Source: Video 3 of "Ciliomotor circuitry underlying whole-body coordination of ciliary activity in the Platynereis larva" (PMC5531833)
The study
The authors map the neurons that connect to multiciliated cells and use calcium imaging, transgenic labelling and neuron ablation to ask how the nervous system controls the cilia the larva swims with.

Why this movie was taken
It is part of the basic description of ciliary activity, combining calcium imaging with a transmitted-light view. A 72 h-old larva, immobilised between slide and coverslip, is seen in ventral view; only its left side is shown. No drug or ablation is mentioned. Left panel: GCaMP6s, a calcium indicator expressed ubiquitously (brighter when calcium rises). Right panel: differential interference contrast (DIC) of the same region, for viewing the cilia. Outlines and labels in the opening frame mark the measured regions, from top to bottom: prototroch (the main ciliary band, between head and trunk) and paratrochs I, II and III (bands of the three trunk segments). Recorded at 3 frames per second, played at 25; the file contains repeated frames. No printed clock or scale bar.

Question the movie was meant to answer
Does calcium change in the cells of the different ciliary bands over time, and how does any change relate between bands and to what the cilia are doing?

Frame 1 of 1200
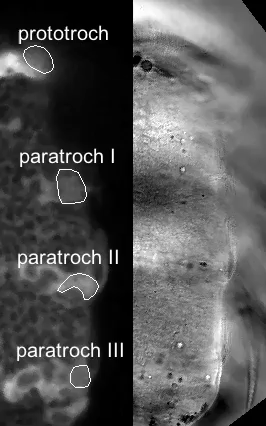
The trunk of this three-day larva carries rows of multiciliated cells that propel it: the prototroch, the main swimming band between head and trunk, and a paratroch in each of the three segments. Each cell bears many motile cilia whose dynein motors can drive beating without nervous input, so neurons act mainly by modulating or stopping the beat. Calcium is a likely link: in other ciliated larvae, depolarisation of ciliated cells accompanies arrest of the cilia (PMC7017327), whereas in vertebrate airway cells calcium speeds beating. The recording therefore asks whether calcium changes in these bands, whether widely separated bands change together, and whether the cilia beat or stand still when it does.

At the start, GCaMP6s is clearly brightest in paratroch II among the measured bands, with weaker signal in the prototroch and paratrochs I and III. The brightest tissue lies just medial to the prototroch outline. These differences may reflect expression, cell thickness or focus as much as calcium, so each band must be compared with itself over time. The prototroch looks smooth in DIC, and the cilia of paratroch II lie as one orderly fringe along the flank, visible in GCaMP6s too. Such order suggests cilia standing still, probably an arrest, although one still frame cannot show motion or tell whether calcium is at rest.

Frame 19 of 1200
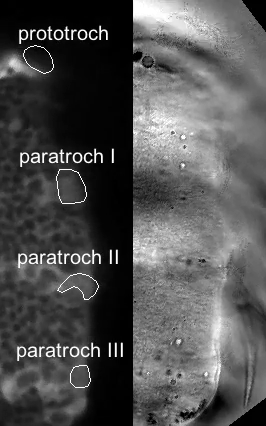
The ciliary bands leave a calcium-high, arrested state together and start to beat. At first the cilia lie in smooth, orderly fringes, those of paratroch II held along the flank. By about frame 7, ragged, changing ciliary texture appears around the prototroch and paratroch II, as expected of beating cilia sampled too slowly to resolve each stroke. GCaMP6s starts down at that same moment and keeps falling: prototroch signal drops by about 70%, paratroch II by about 30%, and paratrochs I and III by nearly a fifth, while the trunk tissue between the bands stays constant. The bright tissue medial to the prototroch dims by about a third too, so it shares this fall.

The cilia thus move while calcium is still high but has begun to drop. That fits other work on this larva, in which cilia stay arrested as long as calcium rises and resume when it starts to fall (PMC7017327). Probably calcium entry stops, and pumps then clear the cells. A common neural input ending could explain the joint decline. The body slips headward as beating starts, probably pushed by the restored stroke; the steady trunk signal argues that the dimming is not caused by this movement.

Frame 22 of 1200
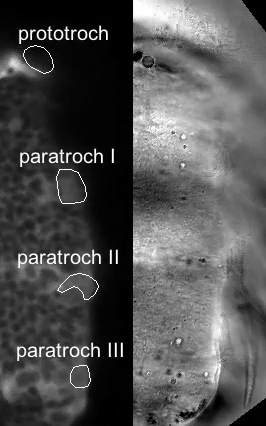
The ciliary bands are now beating with calcium low and fairly steady. Over this second or less, GCaMP6s barely changes in any of the four bands: the prototroch stays dark, and paratrochs I to III keep nearly the same weak signal, with paratrochs II and III still settling slightly. Meanwhile the cilia beside paratroch II change from a faint fringe to a broader, streaked patch beyond the flank. The texture around the prototroch also remains ragged and altered, and fainter streaks appear beside paratroch I. Such changing patterns fit cilia caught at different stroke phases, although single frames cannot give beat frequency.

Beating therefore does not appear to need a matching rise in bulk calcium. Probably the ciliary dyneins run on ATP at resting calcium, and the earlier calcium rise held them back. The tissue medial to the prototroch is still the brightest, but it has stopped dimming just as the band has. Since the two fell together, it may belong to the same ciliary band or to cells sharing its input, its higher level reflecting expression, thickness or focus.

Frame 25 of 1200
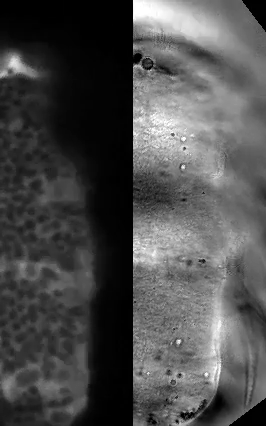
The prototroch appears to be starting a new arrest, ahead of the paratrochs. Its ragged texture gives way to a smooth band of cilia, and its GCaMP6s turns upward from the trough, by about a quarter, while the tissue medial to it brightens slightly too. The paratrochs have not joined: paratroch I is essentially level, and paratrochs II and III are at or just below their last values, as is the trunk between them. The apparent brightening of the trunk as the labels disappear is therefore not a calcium change.

The cilia of paratroch I form a more compact, curved fringe at the flank, whereas the patch beside paratroch II shrinks but stays ragged. The larva has also begun to slip tailward, as expected if prototroch thrust weakens. The rise is small, so one frame cannot exclude a chance alignment of strokes, but smooth cilia, rising calcium and lost thrust point the same way. Probably a depolarising input has reached the prototroch, and only a little calcium needs to enter before its cilia stop.

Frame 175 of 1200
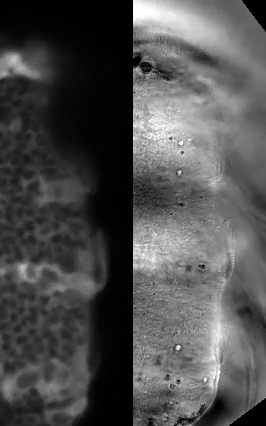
The ciliary bands are switching repeatedly between beating with low calcium and standing still with raised calcium, and this frame falls within the fourth closure of the interval. Calcium in all four bands peaks near frames 40, 87 and 129, and is high again now. Each time the prototroch is mostly smooth while its GCaMP6s climbs, and turns ragged as the signal starts to fall. Paratroch II rises as strongly; paratrochs I and III join more faintly. In these phases the cilia of paratroch II themselves appear in GCaMP6s as a curved fringe, probably because indicator inside them reports calcium and because still cilia no longer blur.

The trunk between the bands stays constant, so these reversible, shared changes are not drift. A common neural input probably depolarises all bands, admitting calcium that arrests the cilia; once entry ends, beating resumes while calcium is still high. The prototroch leads slightly, with paratrochs II and III following about four file frames later, at most 1.3 s, so the input may arrive or take effect along the body in sequence. Arrest is not absolute: single ragged frames interrupt some closures.

One medial trunk cell, round and just behind the prototroch, flashes as the third closure develops, but not in the others, so it is not needed for every closure.

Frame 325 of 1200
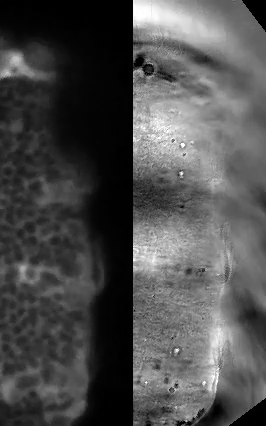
The ciliary bands complete three more arrest-and-release cycles after the last closure ends, and are now stopping again. All four bands peak together near frames 227, 258 and 291, separated by beating spells of only about 13 to 20 file frames, in which the prototroch goes dark and ragged and the cilia of paratrochs I and II splay into changing tufts. The rhythm is fairly regular, one closure every 30 to 45 file frames, at most about 15 s.

Now the cilia of paratroch II lie along the flank again and prototroch GCaMP6s has already doubled from its trough, but the paratroch II cells are clearly dimmer than in the last closure. This is an early arrest, with paratroch calcium only beginning to climb. The cilia are already folded, so probably a small calcium rise near them, or its rate of increase, stops them well before the bulk signal peaks, although calcium-independent stopping cannot be excluded.

The curved fringe in GCaMP6s therefore says mainly that the cilia are still, and is weaker evidence for ciliary calcium than I suggested. The recurrence at a steady pace without any visible stimulus fits a spontaneous, shared neural drive. In other work on this larva, rhythmically active neurons are thought to act as such a pacemaker (PMC7017327).

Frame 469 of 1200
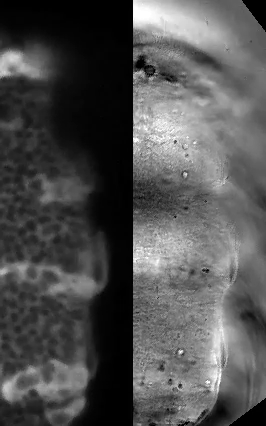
The ciliary bands keep cycling between beating and arrest, and the present arrest is unusually long and strong. The closure that was starting in the last note develops fully, peaking near frame 337, and another follows near 380; after each, the prototroch goes dark and ragged. From about frame 410, however, calcium climbs and does not return to its trough. Around frame 451 the bands briefly reopen: the cilia of paratroch II swing outward as a tuft and the prototroch turns ragged, yet its calcium only sags partway and both posterior paratrochs stay bright. By now the cilia are folded again, and paratrochs II and III are brighter than in any earlier closure of the interval, while the trunk tissue between them is unchanged, which argues against a focus shift.

Probably a renewed input arrived before calcium was cleared, so it accumulated, although slow GCaMP6s decay could add to this. Bulk calcium level alone therefore does not set the beat; whether calcium is still entering, or its level near the cilia, may matter more.

The medial trunk cell flashes strongly just as the first closure ends, while prototroch calcium is falling. Earlier it flashed as a closure was building, so it has no fixed place in the cycle.

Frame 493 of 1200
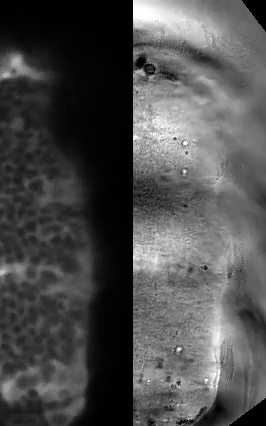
The ciliary bands are released from arrest almost together and then beat through this interval while their calcium runs down. After one brief ragged moment in the prototroch, its cilia turn from smooth to ragged and the folded fringes of paratrochs II and III break into tufts within a frame or two of each other; the cilia of paratroch I also change position. Calcium begins to fall in all bands at this point. It is halfway down within about 8 to 10 file frames, at most about 3 s, in the prototroch and the paratrochs alike. By the end, prototroch and lateral paratroch II are close to their troughs, whereas paratroch III, which had risen furthest in the long arrest, still keeps a small residue.

The joint onset fits the end of a shared neural input, with calcium entry stopping and pumps then clearing the cells. Cilia again move while calcium is high, provided it is falling. The similar decay suggests that the bands clear calcium at comparable rates, though it may partly reflect GCaMP6s itself; paratroch III probably just started from a larger load. Some prototroch glow may, however, have come from still cilia that then dispersed.

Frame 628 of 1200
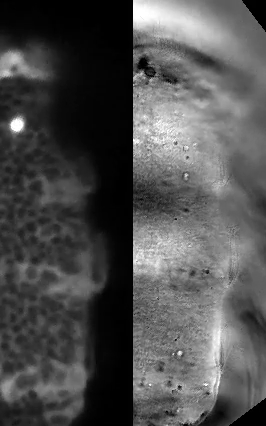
The ciliary bands pass through one short arrest and one longer, interrupted one, and are now in a third. The first peaks near frame 511. The second spans about frames 540 to 577, with calcium held high while brief bursts of ragged prototroch cilia break in. The present one began near frame 609. In the interruptions, the prototroch can be vigorously ragged while the cilia of paratroch II still lie as a curved fringe and its cells stay bright, so the near-joint release in my last note is not a fixed rule. Between arrests all bands beat and run down to low calcium.

In the present closure the prototroch is smooth and glowing, and all three paratrochs, including paratroch III, have brightened clearly as their cilia fold. The medial trunk cell now flashes intensely, but only about a dozen file frames after calcium began to rise, so it did not start this closure. Its timing resembles neither of its two earlier flashes closely, and it may run on its own slower rhythm; its identity is unknown here. A slender cell near the tail end, behind paratroch III, also lit up briefly while the bands were beating.

The body slips slightly tailward in each arrest, probably because ciliary thrust has stopped, although muscle contraction could do the same.

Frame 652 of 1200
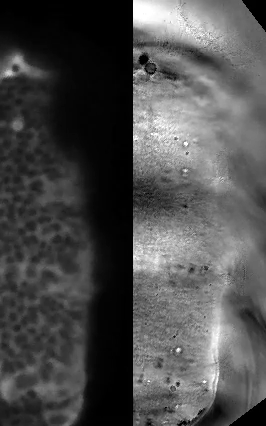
The ciliary bands are released from arrest almost together and settle back into beating with low calcium. Right after the closure, the prototroch turns ragged and loses its glow, while the folded fringes of paratrochs I and II open into shifting tufts and paratroch III soon follows. GCaMP6s in all bands then fades gradually, halving in about 8 to 10 file frames, so motion again resumes before bulk calcium has finished falling. Paratroch III returns nearly to its trough, as do the others.

The medial trunk cell stays intensely bright just after release, then dims steadily. Its firing has probably stopped, with calcium clearance and GCaMP6s decay setting the tail, so this brightness does not prove that it was active after the cilia restarted. Its decline alongside release is weak evidence of a link to closure, because the cell lit up late in the arrest and was bound to fade about now whatever the bands did.

The body also creeps back headward as beating resumes, which supports ciliary thrust as the reason for the earlier tailward slip, although muscle relaxation remains possible.

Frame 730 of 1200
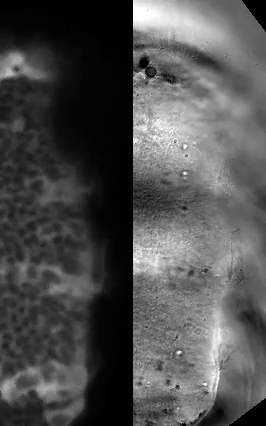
The ciliary bands go through one short arrest and then a long, unsteady one in which prototroch and paratrochs no longer switch strictly together. In the first, peaking near frame 676, the prototroch becomes smooth with a GCaMP6s glow while the paratroch cilia fold. It turns ragged again while paratroch II is still folded and bright, and all bands then loosen as the paratrochs dim to low calcium. From about frame 705 calcium rises again and stays high, but the cilia keep breaking free for a frame or two: paratroch II swings out while the prototroch is smooth, then paratrochs II and III refold while the prototroch is ragged. Now the prototroch is smooth and glowing, whereas the cilia of paratrochs II and III are splaying into tufts although their cells remain bright.

A shared input probably still drives the bands, but when calcium merely holds a plateau each band seems to slip out of arrest independently; thresholds may differ, or inputs may be partly separate. Paratroch III ends much brighter than it began because of this long plateau, not by carry-over, since it had returned to its trough after the first arrest.

The medial trunk cell stays dim after its earlier flash fades, so strong activity there is not needed for these closures. The body again slips slightly tailward in arrests and headward between them, consistent with changing ciliary thrust.

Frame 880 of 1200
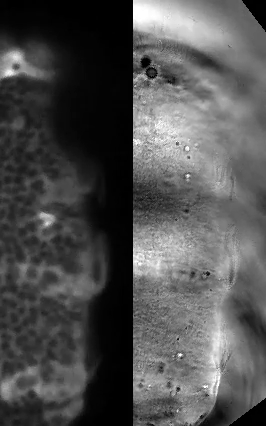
The ciliary bands leave the long arrest, close three more times, and are now arresting again. Calcium in the bands peaks near frames 783, 812 and 847, with the second closure weak, and beating spells of only about 15 to 20 file frames lie between. Each time the prototroch smooths as its GCaMP6s rises and turns ragged as it falls, and the cilia of paratrochs I and II fold. Now the prototroch is smooth and glowing, and the cilia of paratrochs I and II stand as curved fringes.

Early in the first of these closures, an elongated cell along the trunk-side edge of the prototroch flashes abruptly, about fourfold, then fades over some 15 to 20 file frames, although the prototroch itself brightens only modestly. It is silent in the other closures, so it is a separate cell, perhaps a neuron, muscle or gland cell, and not part of the band's own rise.

A cell between paratrochs I and II, different from the medial trunk cell and not active before, also lights up. It begins to brighten while the prototroch is still dark and ragged, about ten file frames before the present closure, and is now intensely bright; nearby tissue brightens faintly, probably from out-of-focus light. It may take part in starting this closure, but the earlier ones occurred without it. The body slips tailward again, as expected if thrust has ceased.

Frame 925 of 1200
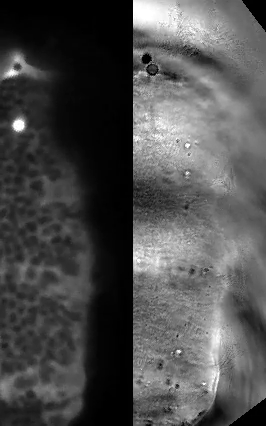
The ciliary bands release from the closure in sequence, prototroch first, and then mostly beat as their calcium runs down. The prototroch cilia turn ragged and its GCaMP6s glow fades while the paratroch II cilia still lie in a folded fringe beside bright cells. That fringe then opens into a tuft, and paratrochs II and III keep dimming. Later the prototroch is smooth for a moment with only a slight calcium upturn, and paratroch II stays low, so this is a stroke phase or an abortive arrest. The staggered order, only a few file frames, again suggests a small band-specific delay behind a shared input, and the headward return of the body fits restored thrust.

The flashing cell between paratrochs I and II fades during and after release, slowly enough that clearance and GCaMP6s decay probably set the tail. At the end, the medial trunk cell of earlier notes, the round one just behind the prototroch, abruptly becomes intensely bright again while the prototroch is dark and all bands look ragged. This time it fires in the beating phase, unlike its flash within the arrest before. It may be a neuron active independently of the closure rhythm or just ahead of the next arrest, but a sensory or gland cell is equally possible.

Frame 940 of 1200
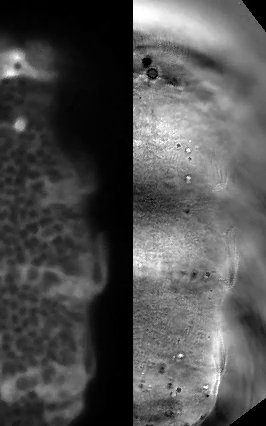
The ciliary bands arrest together soon after the round cell's flash, with one brief break in the prototroch. At first the cell is intensely bright while all bands still look ragged. Then the prototroch becomes smooth with a weak GCaMP6s glow, and the cilia of paratrochs II and III fold along the flank. The cell is already dimming by then and keeps fading, so its activity preceded this arrest by about ten file frames. Because its earlier flashes fell at other points in the cycle, this order may be chance.

The prototroch cilia next fan outward for a moment, and those of paratroch I swing out, while paratrochs II and III stay folded. The prototroch then smooths again. Its calcium rises without a dip through this break, nearly tripling over the interval, so the break is probably an isolated stroke escaping from a continuing input, not a release followed by a second one. Paratrochs II and III start to brighten about four file frames after the prototroch and end bright. The tailward slip of the body again fits lost thrust.

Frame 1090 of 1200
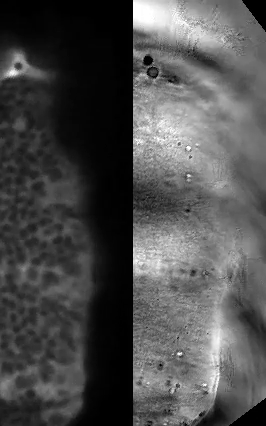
The ciliary bands release, arrest twice more, and end beating with calcium run down. After the first release the prototroch is dark and ragged, while paratroch II opens into a tuft and dims. In the next arrest, peaking near frame 995, the prototroch smooths and its GCaMP6s glow returns, and the paratroch II cilia mostly fold but point outward at times while its cells brighten. The second arrest is longer, with calcium held high from about frame 1030 to 1057 and brief ragged bursts in the prototroch while paratrochs II and III remain folded and bright. All bands then loosen, and lateral paratroch II fades almost to the level of the surrounding trunk.

This supports a shared drive with small band-specific delays. The prototroch starts each rise and fall a few file frames before paratrochs II and III, but their calcium then decays at about the same pace, so faster clearance in the prototroch is not needed to explain its lead; input may simply reach it first. The final run-down shows that one uninterrupted beating spell is enough to return every band to its trough.

The round cell fades at the first release and stays dim in both later arrests, so it is not necessary for closure. The cell between paratrochs I and II brightens slightly once more near frame 1075, while the bands are beating, so its activity is not tied to arrest. The small headward return of the body fits restored thrust.

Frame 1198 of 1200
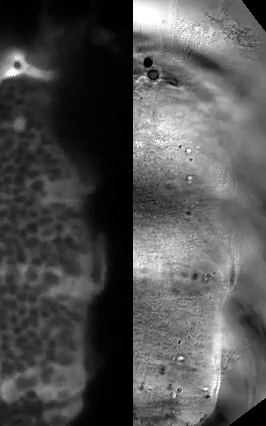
The ciliary bands go through two more complete arrest-and-release cycles and are partway through a third, unsteady one as the recording ends. The first peaks near frame 1106 and the second near 1147; in each, paratrochs II and III are folded and brighter, and the prototroch is smooth apart from brief ragged moments. It then turns ragged and dark as all bands dim. In the third, calcium rises from about frame 1167 and holds a plateau, but the cilia keep breaking free. At the end paratroch II is folded, whereas the prototroch and paratroch III have splayed cilia although prototroch calcium is still near its recent peak.

The round cell stays dim in the first two arrests, then flashes while the prototroch is ragged, just as its calcium begins to turn up, and fades as paratroch II folds. This resembles the order seen around frame 925, but its other flashes came during an arrest or as one was ending. Its five flashes are spaced about 230 to 300 file frames apart, against about 46 for the closures, so it probably follows a slower rhythm of its own.

Overall, cilia stand still mainly while calcium is rising and restart when it begins to fall. On a plateau they stop only intermittently. Probably a spontaneous, shared neural drive sets these episodes, with small delays between bands.

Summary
Each multiciliated band switches rhythmically between beating at low calcium and standing still with raised calcium. The file contains repeated frames, so I use frame numbers; 1200 frames is at most about 400 s. The bands leave an arrest in the first 20 frames. They then close about 25 more times without any visible stimulus, roughly every 46 file frames (at most about 15 s). Most closures are brief, but some are long and interrupted (about 410–473, 540–577, 705–740 and 1030–1057), and in the first of these paratroch calcium reaches its later maximum. Uninterrupted beating spells let every band run down. Calcium rises in the prototroch first, in paratroch I about two and in paratrochs II and III about four file frames later (at most 1.3 s). It then halves in about 8 frames in every band. The trunk between the bands stays nearly constant, apart from one flash of a nearby cell. The recording ends in an unsteady closure.

Probably a spontaneous neural drive shared by the bands admits calcium that arrests cilia; beating returns when entry stops, before clearance is complete. In other work on this larva, cholinergic neurons induce closures and pacemaker neurons drive the rhythm (PMC7017327). The movie shows neither the neurons' connections nor the calcium channels.

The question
Largely answered. Calcium changes in all four bands, nearly in step: the correlation between prototroch and paratrochs is about 0.9 once the small delays are allowed for. Arrest goes with rising calcium more than with high calcium. At the same intermediate prototroch level, the cilia look still in about 56–70% of frames while calcium rises but in only 3–6% while it falls. This agrees with earlier work linking closure to the rate of calcium change (PMC7017327). Coupling is imperfect at the level of cilia: single strokes escape during arrests, and on calcium plateaus the bands slip free separately (around 730 and 1198). The body slips tailward in arrests and headward in beating, which fits changing thrust. Causation, beat frequency and exact lags remain unresolved because sampling is slow, GCaMP6s decays slowly and still cilia themselves add fluorescence. One larva, without ablation, cannot show that neurons coordinate the bands.

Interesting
1. Cilia restart while calcium is still high, as soon as it begins to fall. They may sense calcium influx or its rate of change, or the calcium near the axoneme may drop before the bulk signal. The pattern is fairly certain here; its mechanism is not. Calcium clamped at steady levels, or an indicator targeted to the cilia, would separate these.

2. Prototroch calcium leads that of paratrochs II and III by a few frames in nearly every cycle, yet decays at the same pace. The input may reach the bands in sequence, or the paratrochs may respond more slowly; faster clearance in the prototroch is not needed. The lag is fairly certain; its cause is not. Faster imaging together with the candidate motor neurons would test this.

3. A round cell just behind the prototroch flashes five times (about 111, 341, 625, 921 and 1169), every 230–300 frames, at no fixed point of the much faster closure cycle. Other cells flash strongly once: one along the trunk-side edge of the prototroch (763), one near the tail (585) and one between paratrochs I and II (from 857, with a weak echo near 1075). They probably do not generate the closure rhythm, and could be neurons, sensory cells or gland cells. Confidence is moderate for the lack of phase locking, low for identity. Cell identification and single-cell ablation or activation would test their roles.

